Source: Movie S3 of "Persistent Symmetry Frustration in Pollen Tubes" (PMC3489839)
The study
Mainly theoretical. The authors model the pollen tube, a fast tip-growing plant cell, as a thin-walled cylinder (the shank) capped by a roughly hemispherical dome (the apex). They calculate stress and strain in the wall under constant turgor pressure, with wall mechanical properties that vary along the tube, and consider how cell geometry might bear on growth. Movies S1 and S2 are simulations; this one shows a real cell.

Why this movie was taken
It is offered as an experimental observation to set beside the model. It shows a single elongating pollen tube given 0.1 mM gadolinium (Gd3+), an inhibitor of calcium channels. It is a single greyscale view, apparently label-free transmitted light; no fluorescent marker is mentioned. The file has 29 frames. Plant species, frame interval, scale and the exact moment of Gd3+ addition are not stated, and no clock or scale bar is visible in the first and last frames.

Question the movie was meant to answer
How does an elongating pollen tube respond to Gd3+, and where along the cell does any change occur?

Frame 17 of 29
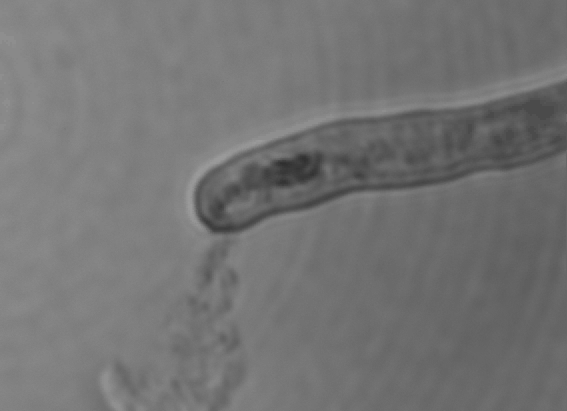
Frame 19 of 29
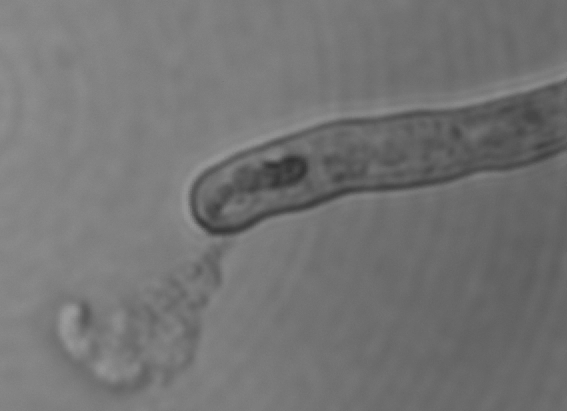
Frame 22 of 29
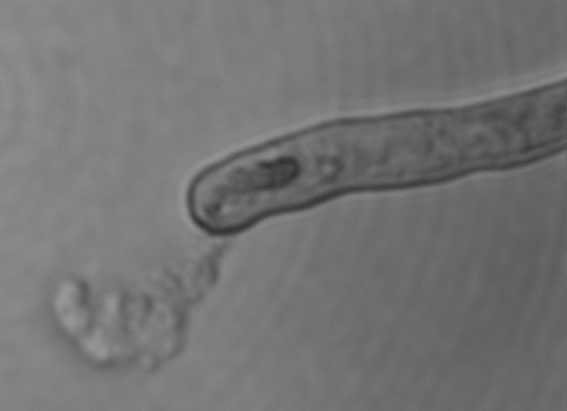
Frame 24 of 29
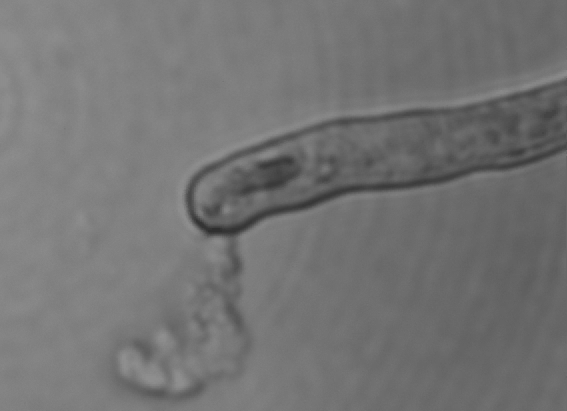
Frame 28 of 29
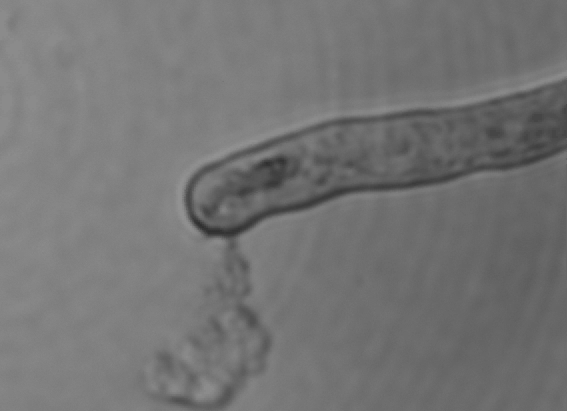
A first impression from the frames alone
The dome recoils at rupture, returns within about two frames, then moves beyond its pre-burst position. Frames show: the dome edge retracts by a few percent of a tube width at frame 17. It is back by about frame 19 and then moves forward in diminishing steps to frame 29, becoming blunter, while the bends in the shank stay nearly fixed. Established knowledge: a turgid walled cell with an open breach should lose pressure, and irreversible wall expansion should stop. Inference: either the breach was obstructed quickly and turgor partly returned, so that the apical wall yielded again, or the wall relaxed passively or the tip tilted. If the advance is real yielding, this movie holds an unload-reload test of the apical wall in a single living cell. The recoil gives the elastic strain and the later creep gives the plastic part. The background does not mention any recovery after bursting.

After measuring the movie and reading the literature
One burst pollen tube narrows, re-widens, then swells
In the one pollen tube filmed, the tube behind the tip narrows by about 1% when the tip bursts and returns to its earlier width within about four frames, and the tip then swells past its pre-burst outline, as if a leak had closed and pressure had come back, although pressure was never measured.

What could not be tested comes first. Pressure after the burst, a plug in the hole, and whether the later swelling is permanent are all unmeasured. This is one burst in one cell (1 of 1). Movie S1 is a simulation, and S2 is by its caption.

A pollen tube is a thin-walled pressure vessel with a soft growing cap. If it is breached and loses pressure, the shank should narrow elastically and growth should stop. The first reader noticed that the cap jumps back at rupture, returns, and then goes further.

The jump and the advance are there. The dome edge sits at 32.0 px from a fixed centre in frame 16, 28.2 in frame 17, 32.9 in frame 19 and 37.9 in frame 29. Focus drifts, but frames 15 and 17 nearly match and the dome is still 3.1 px back; a focus regression leaves 4.3 px of the 5.9 px overshoot.

The shank also narrows, by 1.0-1.4%, in three measures: 9 of 10 and 10 of 10 stations against frame 16 by two edge measures, and 5 of 5 segments by registration. By frame 20 it has re-widened at 10 of 10 stations in both edge measures. Contents that surged tipward at rupture creep ever more slowly over the same frames. An outflow that slows and a pressure that partly returns explain this best. A limp wall has no evident reason to re-widen, and an in-plane tilt would not move the dome outward at every angle measured.

Several results cut against this. In one edge measure the refocus at frames 6-7 changes width more than the burst does. Width was already falling before the burst as focus drifted. At matched focus the mean width is restored (+0.03 px), but stations near the dome are wider and the farthest narrower.

One part of the first note is wrong. The bends are not fixed at frame 17: near the dome both flanks move 3.7 px toward the grain, against 4.2 px for the dome, while strips further back move about zero. Most of the recoil is therefore not local to the apex and cannot be read as its elastic strain. I also withdraw a rigid slide and return of the whole shank; the nearest strip is still offset at frame 20.

The paper uses the movie only to mark the rupture site; Figs 1 and 2 are schematic and model maps. The nearest paper opened cites the same movie as terminal instability. Swelling on restart is known after metabolic inhibition. What remains new is re-widening and renewed expansion after a burst, in this one cell. Wall-bound beads, z-stacks and a later plasmolysis would decide it.

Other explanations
1. Focus or apparent edge, about 15% for the whole pattern. For: focus drifts, and refocus at f6-7 changes the outer-half-level width more than the burst does. Against: f15/f17 and f11-12/f22-23 nearly match, and the dip and advance remain. It probably supplies 1-2 px of the 5.9 px overshoot.

2. Jostle or jet reaction at f17, about 15% as a contributor to the axial movement. Camera-fixed fringes cannot exclude it. Against: near strips move 3.7 px and far strips about 0, which is not a rigid slide, though straight strips constrain this poorly; it does not explain narrowing. The plume swings about 40 px between f23 and f24 while the dome moves 0.5 px.

3. Tilt, about 15%. In-plane tilt would move one flank inward, but all angles from 100 to 290 deg move outward from f16 to f29. Out-of-plane lift is untested and could give part of the uneven width change.

4. Passive wall relaxation without turgor, about 10%. It predicts no re-widening and no overshoot.

5. Changed contents beside the wall. They persist after f17 while width recovers, so they cannot give the transient alone.

The figures overlap because rivals can contribute together.

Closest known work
NEAREST, PMC3833986 (opened, keyword passages): same group, cites this same Movie S3 as critical instability ending in a burst. What is left as new: the width dip, its recovery and the later swelling in that same cell.

PMC3353927 (opened by keyword): lily tubes burst at a small tip area under hypotonic shock or calcium removal; in the model pressure rises then drops rapidly to zero. Differs: no return in the passages read.

PMC5371762 (opened by keyword): after reversible KCN inhibition the apex nearly always first swells and rounds, then regrows. Same: blunt swelling at restart. Differs: no breach.

PMC13082730 (opened by keyword): moss tip wall elastic strain from plasmolysis with beads. Differs: osmotic, no rupture.

PMC4204789 (opened by keyword): review; about twice normal turgor bursts tubes; no recovery in the passages.

PMC2879413, PMC5431147, PMC8262946, opened by keyword: burst or ruptured tips, no reinflation in the passages.

PMC5745230 (not opened; abstract): wound sealing of fungal septa.

Search covers titles and abstracts of open papers only; older physiology may hold this.

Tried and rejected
Measurements set aside: columnwise darkest-pixel contour (jumped to organelles; upper-wall shifts ran to the search limit); stations at x 460-500, where the upper edge locked onto contents; steepest-gradient edges, quantised by about 2 px.

Rejected: defocus alone as the cause; bends fixed at f17.

Withdrawn from my first version: that the whole visible shank slides about 2.7 px as one piece and returns. Segment fits show 3.7 px near the dome and about 0 at x 390-450, with the nearest strip still offset at f20. I do not claim a strain gradient, because straight strips carry errors up to 1.45 px.

Also withdrawn: use of axial position as a second pressure gauge.

Not possible: absolute pressure, strain or rates; plug imaging; permanence.

